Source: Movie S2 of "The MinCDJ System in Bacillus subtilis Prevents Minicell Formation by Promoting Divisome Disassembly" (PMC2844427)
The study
The authors use fluorescence microscopy and molecular genetics in the rod-shaped bacterium B. subtilis to ask what MinJ does. MinJ is a membrane protein of the Min system, which helps control where cells divide, and links DivIVA to MinC and MinD.

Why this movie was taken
It follows MinJ over time in living, growing cells, to go with still images. Strain MB001 carries GFP-MinJ at the amyE locus under a xylose-inducible promoter, induced at a low level (0.1% xylose) because a CFP fusion at the native locus was too dim for time lapse. Cells grow on a thin strip of agarose with chemically defined medium and are filmed on a DeltaVision microscope. One merged panel: deconvolved GFP-MinJ fluorescence (apparently green) and phase contrast (apparently red). The frame interval is not stated and no clock is printed. Scale bar 10, presumably µm.

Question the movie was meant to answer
Where is GFP-MinJ in the cell, and does its location change as cells grow and divide?

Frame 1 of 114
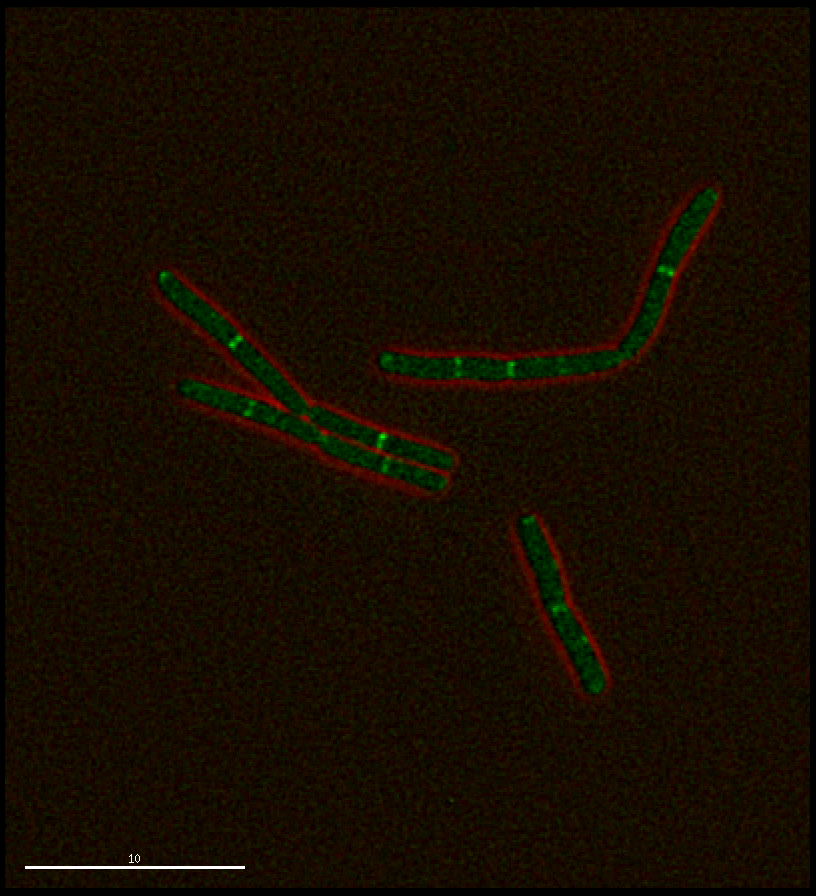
These Bacillus subtilis rods grow by elongating and divide when an FtsZ ring assembles the machinery that builds a cross-wall. The Min system prevents that machinery from working in the wrong place. From other work, DivIVA gathers where membrane curves sharply inward, at young septa and poles; MinJ, a membrane protein, binds it and recruits MinD, which carries the division inhibitor MinC. If MinJ simply stayed at poles, it would guard old ends; if it moves to each new division site, it could act beside the active machinery, perhaps blocking a second division there. Following GFP-MinJ through growth can separate these possibilities.

The cells are already at mixed division stages, several still joined end to end in short chains. GFP-MinJ is most concentrated in bands across the rods, at division sites or recent septa, and only weakly enriched at some free poles. Some bands resolve into a spot on each side wall, as expected for a ring in optical section; others span the width, suggesting a more closed septum. Band brightness varies, probably reflecting septal age. The dim signal throughout the cells may include unrecruited membrane protein and background. One frame cannot show whether the polar protein arrived there, stayed after division, or is leaving.

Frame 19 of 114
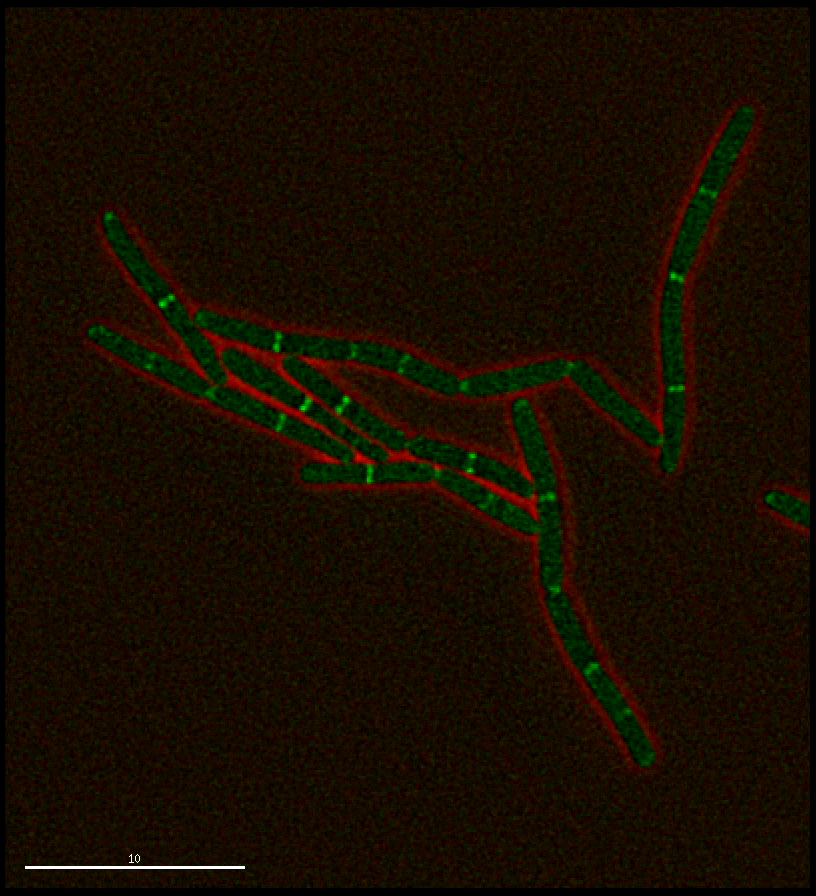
As the rods elongate through about one more round of division, GFP-MinJ builds up at the new division sites while thinning at the old ones, so it does not simply stay at the poles. The lone rod doubles in length, from about 9 to 18 µm; its original central band is now a weak signal at a constricted junction, and both daughters have gained a band near their own middle. The bent chain repeats this. One of its two brightest septa dims as it constricts, while the other, on the far arm, still holds its band. A faint site beside the dimming septum strengthens, then dims in turn as the chain kinks there, and fresh bands form between the old junctions. This supports septal age as the source of uneven brightness.

Probably DivIVA draws MinJ to each new ingrowing septum. Protein may leave older sites, but new synthesis, bleaching or a septum splitting into two rounded poles could also contribute. Separated ends keep only weak signal. Several chains have come apart, their cells now lying side by side.

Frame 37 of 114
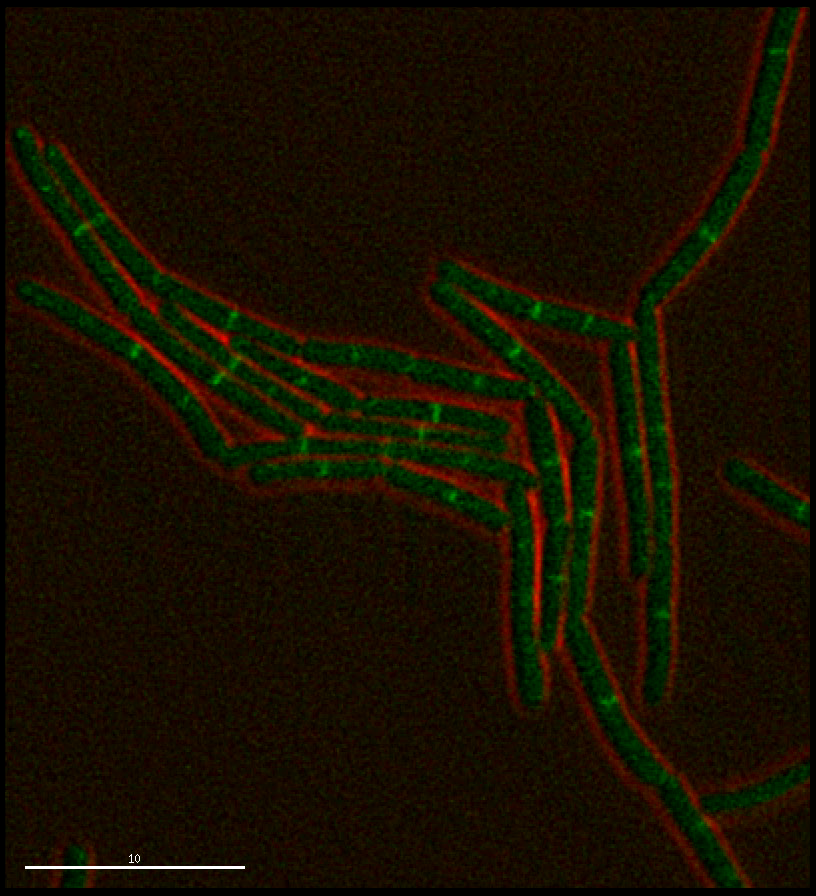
Each daughter now repeats the cycle at its own middle, and GFP-MinJ marks each site most strongly while it is young. In the bent chain, the two cells that had no midcell band each gain one: in the end cell it starts faint, then brightens across the full width. It looks dimmer and more compact in the last image, but bands fade throughout the field there as focus softens, so that change cannot be read as the septum closing. Its neighbour still holds a central band while one daughter half starts the next, so recruitment begins before the previous site is cleared.

The chain also breaks at an old junction, and the freed poles are left almost bare. Equal splitting of a septum should leave about half the signal on each pole, and bleaching alone should not spare new bands, so loss or relocation from old sites is more likely, though synthesis may supply the new ones. Growth folds the chains into side-by-side bundles. New bands form mid-daughter, not beside fresh poles, consistent with Min control but not a test of MinJ's role.

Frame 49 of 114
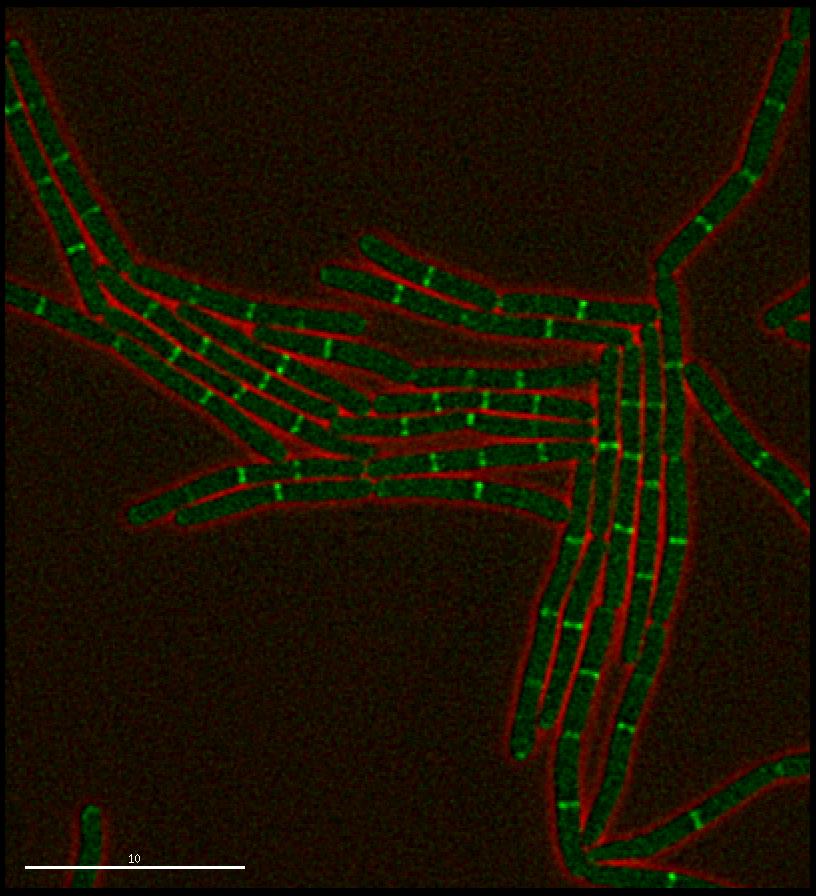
Old division sites now hand over to new ones through an overlap: GFP-MinJ gathers at the daughters' middles while the mother septum still carries it, and only later does the mother septum lose it. The two rods lying side by side beyond the bundle show the whole sequence. Each first holds a central band flanked by quarter-position bands; then the centre constricts into a junction with weak or almost no signal, while both daughter bands strengthen. Neighbours in the bundle are at the earlier, three-band stage. One has a compact central signal but a new band in only one daughter, so sister cells need not start together.

Many bands resolve into paired wall spots, fitting rings around ingrowing septa. Their strong return in sharper focus shows that the previous dimming was largely optical, yet free poles remain almost bare, strengthening the case for loss there. Redistribution through the membrane, probably following DivIVA, fits, but this movie cannot separate it from turnover plus continued xylose-induced synthesis.

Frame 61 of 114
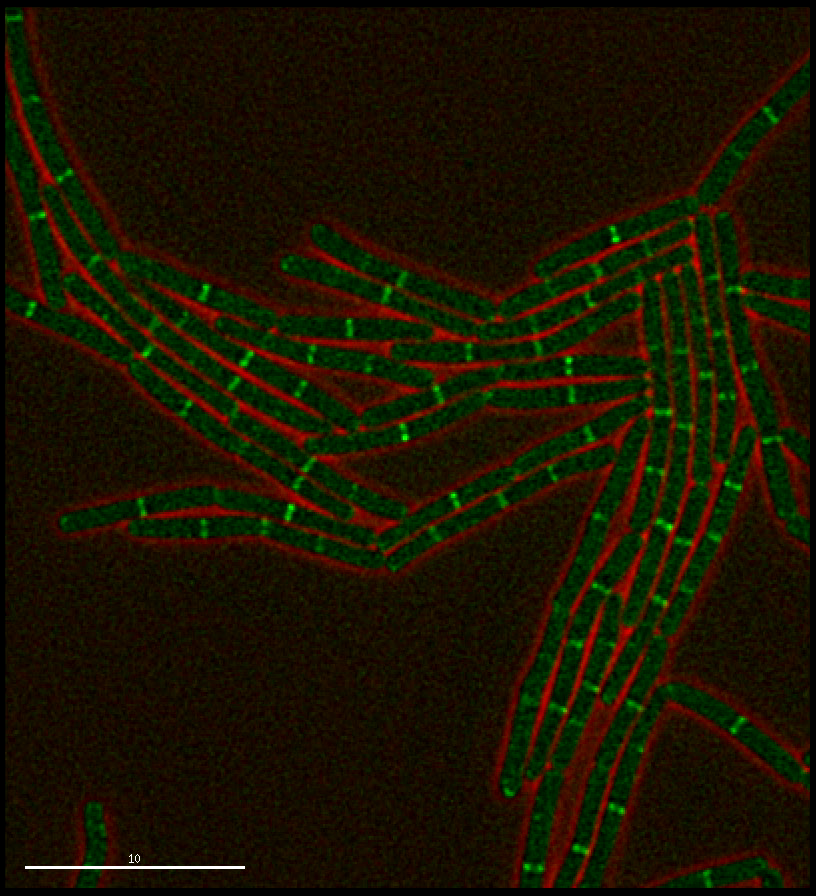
GFP-MinJ runs the same handover again in each lineage, and two neighbouring rods at the bundle's lower edge show it one stage apart. The three-band rod's central signal shrinks to a small spot, then fades as a waist forms there, leaving a band in each daughter. Its neighbour starts with one strong central band; a band appears first in one daughter and then in the other while the centre falls to about half its former signal, until the three are similar.

The rod that had a band in only one daughter also gains one in the other, while its mother septum dims into a kinked junction. Sister cells can therefore start out of step without one missing its turn. This fits each cell assembling its own division site as it grows, with DivIVA probably recruiting MinJ once membrane ingrowth begins.

Where the upper chain breaks, the freed end stays nearly bare as the cells slide past each other. A small spot at another free pole suggests clearance is not always complete, although MinJ could also have returned there.

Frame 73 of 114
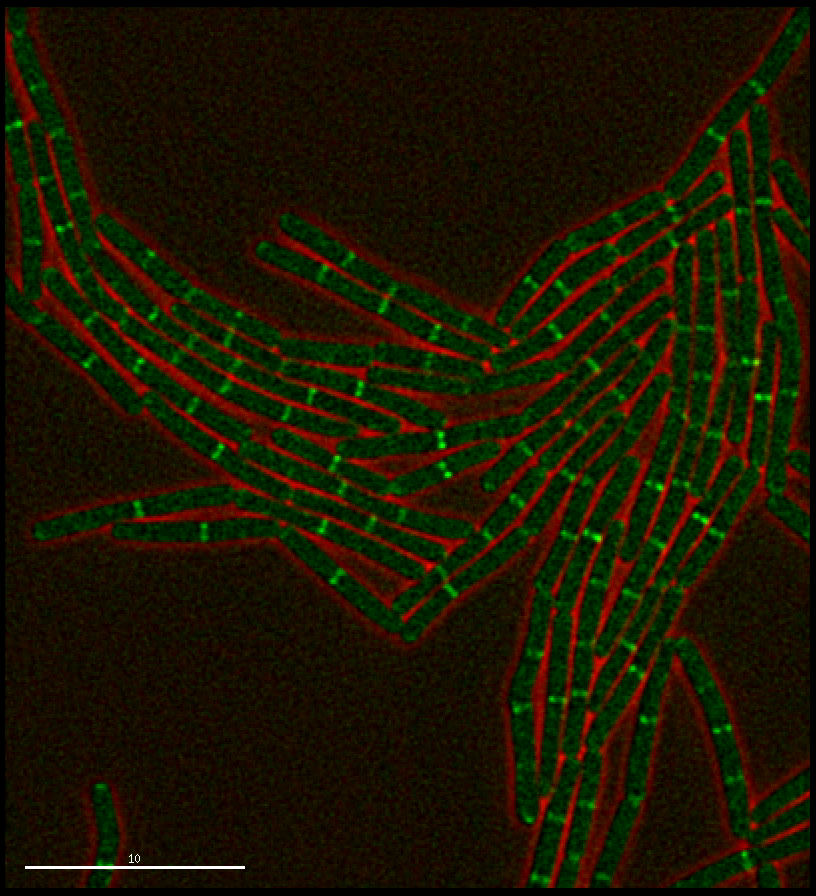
GFP-MinJ starts serving the next divisions before the current ones are finished, and the two parallel rods extending freely from the bundle show this best. As they lengthen by about a quarter, each goes from one central band to three, the new ones in the middle of each future daughter. In the lower rod the centre stays brightest; its free pole keeps a weak cap, well below the bands, while the upper rod's pole is nearly bare. The lone rod lengthened by about 60% over as many frames at the start, so if images are evenly spaced, growth is slowing as the colony crowds. The bent rod beside the open gap has gained a clear band in only one daughter half, again showing that sisters need not start together.

The chain on the bundle's opposite edge is further along: its weak junction folds into a kink with little signal, while the daughters keep their midcell bands.

MinJ therefore sits at septa that are still active, so its presence does not simply shut division down. No second band forms beside them; probably MinJ helps MinCD prevent another ring there, though this movie does not test that. Brief defocus dims all bands together, so that dimming is not release.

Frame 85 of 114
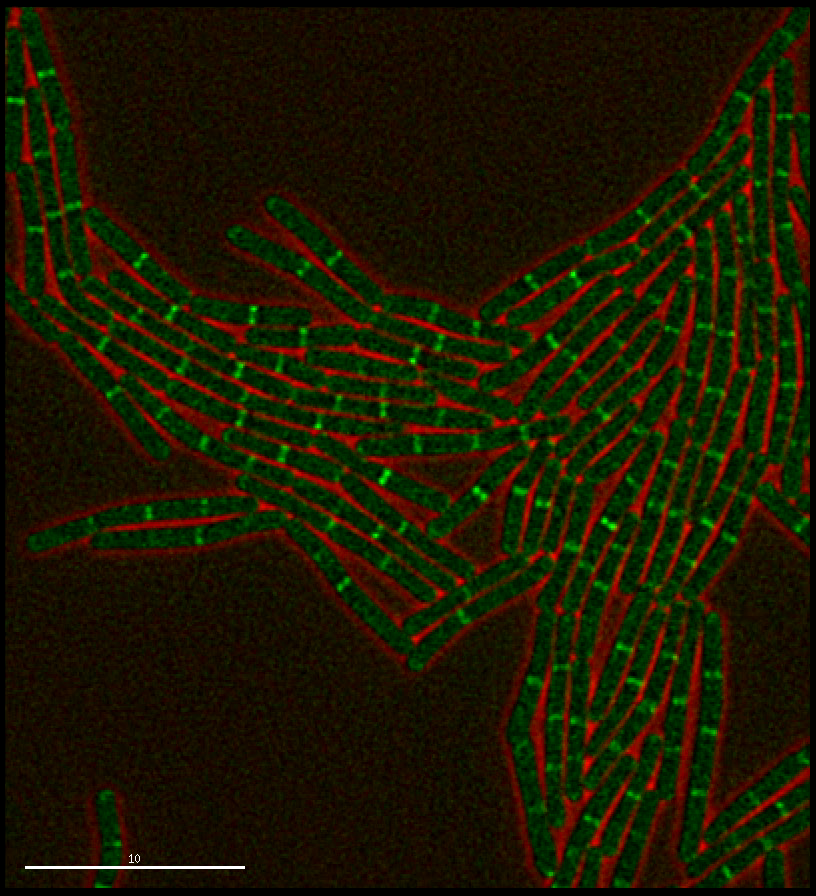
GFP-MinJ completes another handover as mother septa mature. In the two rods that reached into open space, the central bands, brightest in the lower rod, give way to bent junctions with little signal. The outer daughters splay apart, each with a midcell band, while the inner daughters lie against the bundle with bands of their own. Bending probably reflects growth pushing on junctions weakened by wall splitting.

Neighbours are earlier in the sequence. A bundled rod whose central band was among the brightest now has a weaker centre flanked by two daughter bands. In the lower-left pair, one rod goes from one band to three while the other still has one. The formerly bent rod gains its missing daughter band, so the late sister catches up.

Strong bands persist beside these faded septa, so uniform bleaching or defocus cannot explain the losses. MinJ is probably released or turned over as septa finish, although continued synthesis could supply new sites.

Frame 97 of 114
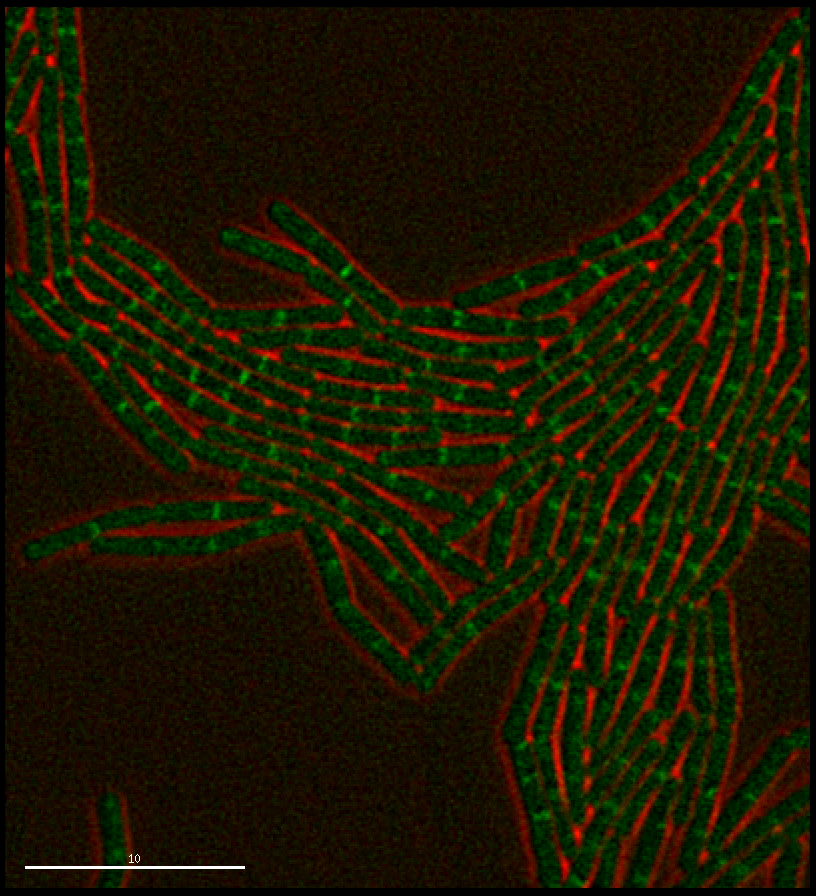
GFP-MinJ continues to pass from mother septa to daughter midcells, most clearly along the open edges of the colony. In the lower of the two rods projecting from the bundle, the central band gives way to a kinked junction with little signal, and the inner daughter gains a new midcell signal. Its upper neighbour keeps a clear central band, so the loss is specific to that septum. In the other open-edge pair, the upper rod's mother band fades while both daughter bands remain. The rod along the bundle's lower edge folds where its strong central band had been, leaving only weak signal there.

The cells now grow much more slowly. Rods at the open edges lengthen by only about 7–14% here, where an early rod gained about 60% over as many frames. If images are evenly spaced, crowding may be limiting nutrients or oxygen, or light may be harming the cells; either way, division sites still change hands.

In the crowded fan, almost all bands weaken together while the signal in the cell bodies hardly changes, so defocus explains this better than release, bleaching or lower expression. The surviving signals still lie across the cells rather than gathering at free poles, consistent with MinJ following successive division sites.

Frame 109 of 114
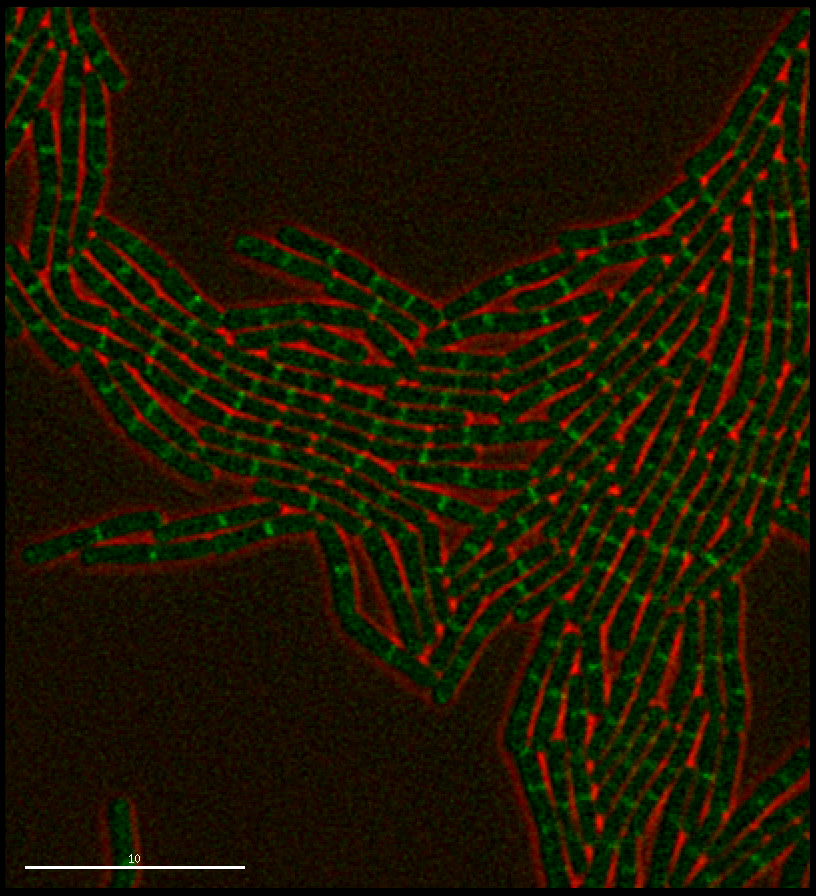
GFP-MinJ moves on to the next generation of sites in the open-edge pair of rods. The lower rod's mother band has become a junction with little signal, while each daughter carries a band near its own middle. Its upper neighbour is further along: the inner and outer daughters now sit offset at their old junction, and the exposed pole there stays almost bare while both midcell bands persist. MinJ therefore leaves, or is not replaced at, a finished septum even as the cell keeps it at a new one. Growth stays slow, the lower rod lengthening by only about 6%.

Crisp bands return throughout the crowded fan partway through this interval before softening again, so MinJ had not been lost from those sites. In places, bands line up across neighbouring rods, probably because folded chains lay closely related cells, at similar division stages, side by side. Crowding has not visibly disrupted midcell recruitment.

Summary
*B. subtilis* rods elongate and build cross-walls at midcell. From other work, DivIVA gathers at strongly curved membrane and binds MinJ, which recruits MinD and the division inhibitor MinC. No clock is given, so times are frame numbers; the 114 frames hold 19 distinct images, each shown six times, so nothing is timed more finely than that. At frame 1, GFP-MinJ marks bands of differing brightness in a few rods and short chains. By frames 19–37 it has faded at maturing septa, and new bands have formed near the daughters' middles. Frames 37–49 show that handovers overlap: a mother septum often keeps its signal while daughter bands appear, then dims as it constricts into a junction. Lineages repeat this through frames 61–109. Most freed poles keep little signal, though a few carry a weak cap or spot. Meanwhile growth, kinking and separation fold the chains into a crowded colony, and elongation slows: rods gain about 60% in 12 frames at the start, about 36% or less by frames 49–73 and about 7–14% by frames 85–97, if images are evenly spaced. Signal in bands falls across the field around frames 37, 67 and 97, but crisp bands return, so defocus explains much of those dips. MinJ probably follows DivIVA to ingrowing septa, where MinCD may prevent a second division alongside.

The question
GFP-MinJ is concentrated at division sites, with a weak signal elsewhere in the cell, and its location changes with each cycle. It appears at midcell, often as paired wall spots or a full-width band, weakens as the septum matures, and appears at the daughters' middles. The movie answers this clearly for location and its change: frame 1 shows the bands, frames 37–61 the overlap and handover, and frames 85–109 its repetition. It answers only partly how this happens. It cannot separate movement of existing protein from turnover plus new synthesis, and shows neither DivIVA, MinCD nor FtsZ. Other work favours movement: septal MinJ exchanges with a half-time of about a minute (PMC8092234), and marked DivIVA moves from old septa and poles to new septa, with DivIVA recovering after bleaching even when protein synthesis is blocked (PMC3927310). The fusion is xylose-induced, so native levels could behave differently.

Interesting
1. Daughter bands often form before the mother septum clears; in one rod (frames 49–61) the centre falls to about half as both daughters gain bands. The sites may share one MinJ pool, or new protein may supply the young sites. The overlap is clear, its source unknown. Photoconverting MinJ at one septum, or stopping synthesis, would tell them apart.

2. Sister halves can recruit MinJ at different times, and the late one catches up (frames 49–61, 73–85). Small differences in length, chromosome segregation or FtsZ assembly could cause this. I am fairly sure of the delay, not its cause. Tracking both sisters with FtsZ and nucleoid markers would test it.

3. Septa lose most signal around when junctions kink, often while cells still touch. Septum completion, rather than cell separation, may trigger loss; I am moderately confident, because frame timing and focus limit the order. A membrane dye would time closure, and autolysin mutants that stay chained would show whether loss needs separation.

